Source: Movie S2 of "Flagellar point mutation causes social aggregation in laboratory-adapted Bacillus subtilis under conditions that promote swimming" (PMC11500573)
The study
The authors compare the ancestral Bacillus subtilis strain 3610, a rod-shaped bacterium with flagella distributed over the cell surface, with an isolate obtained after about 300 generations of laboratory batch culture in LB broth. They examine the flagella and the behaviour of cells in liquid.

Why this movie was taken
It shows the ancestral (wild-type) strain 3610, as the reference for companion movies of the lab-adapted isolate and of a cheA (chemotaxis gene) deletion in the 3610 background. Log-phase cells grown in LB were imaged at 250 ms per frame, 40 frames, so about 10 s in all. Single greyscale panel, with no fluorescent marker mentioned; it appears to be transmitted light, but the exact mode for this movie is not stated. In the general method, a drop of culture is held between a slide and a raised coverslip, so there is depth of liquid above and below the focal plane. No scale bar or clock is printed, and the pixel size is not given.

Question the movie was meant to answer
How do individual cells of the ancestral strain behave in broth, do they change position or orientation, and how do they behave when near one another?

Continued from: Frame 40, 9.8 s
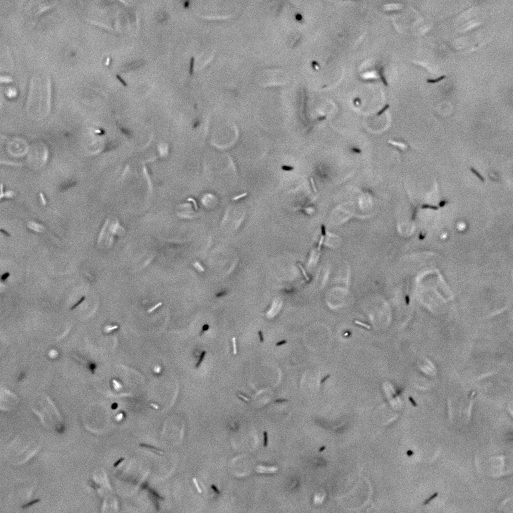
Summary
Ancestral *B. subtilis* cells behave here as a dispersed suspension of mostly independent swimmers. In other work, their rotary motors bundle the flagella for runs and loosen the bundle for tumbles; CheA signalling biases that switch, and phosphorylated CheY favours smooth swimming (PMC3513319). At 0.0 s, the rods and pairs lie in every direction and at many depths. By 0.5 s, neighbours move in different directions. The suspension also drifts slowly one way, by about a tenth of a body length per 0.25 s. With that drift removed, cells that can be followed typically step a little under half a body length per 0.25 s. Of the larger steps by elongated rods, about 80% lie within 45° of the rod's axis (about 50% for chance pairings), as self-propelled swimming predicts. Rods that probably run take steps of about a body length, as at 4.0, 7.5 and 8.5 s. Others swing steeply almost in place (2.5, 5.0, 9.5 s), probably by tumbling. Cells cross or meet and then separate (3.5, 6.0, 9.8 s). Some doublets, probably undivided daughters, fold and reopen as one body (3.0–4.0, 7.5–8.5 s). One long body in the lower left, about three rods long, is displaced by roughly 1.7 of its own lengths, mostly with the drift. At 9.8 s, the cells remain dispersed.

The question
The movie answers the question clearly at the level of cell behaviour and only partly on mechanism. Individual cells change both position and orientation, sometimes together and sometimes separately, as the sequences at 1.2, 2.5, 7.5 and 8.5 s show. Neighbours usually pass or part, including at 2.0, 3.5, 6.0 and 9.8 s, and no clumps build up. The companion movie of the lab-adapted isolate shows what clumping looks like: dense aggregates and long chains that hardly move. Brief contacts cannot be told from overlap in depth, and the doublets that stay together are probably joined daughters. Flagella are unresolved. At 250 ms per frame, fast swimmers may be missed and some cell identities are uncertain, so absolute speeds and tumble rates remain unmeasured. Chemotaxis, and why the strains differ, need separate evidence.

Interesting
The long lower-left body bends but mostly drifts, sideways to its axis. It could be a short chain of SigD-OFF, non-motile cells, since *B. subtilis* cultures are known to mix motile cells with sessile chains, and SigD drives the autolysins and flagella of separated cells (PMC13277317). My confidence is low, because a second long body, seen near the top from about 5 s, moves along its own axis faster than the drift, so length alone does not mean loss of motility. A membrane stain with a *hag* promoter reporter would show septa and flagellin expression.

Doublets swim while flexing reversibly at their middle. This suggests that motility begins before daughters separate and that the division site is pliable. I am moderately confident, although tilt in depth exaggerates bending. Membrane and flagellar labelling at higher frame rates could test whether unequal thrust bends the joint.

Many cells swing end-on and back with little travel. This could mean frequent tumbles, wall effects or swimming along the optical axis. I am confident of the reorientation, but not of its cause. Three-dimensional tracking of wild type, *cheA* and motor-dead *motA* cells would separate switching from rotational diffusion.

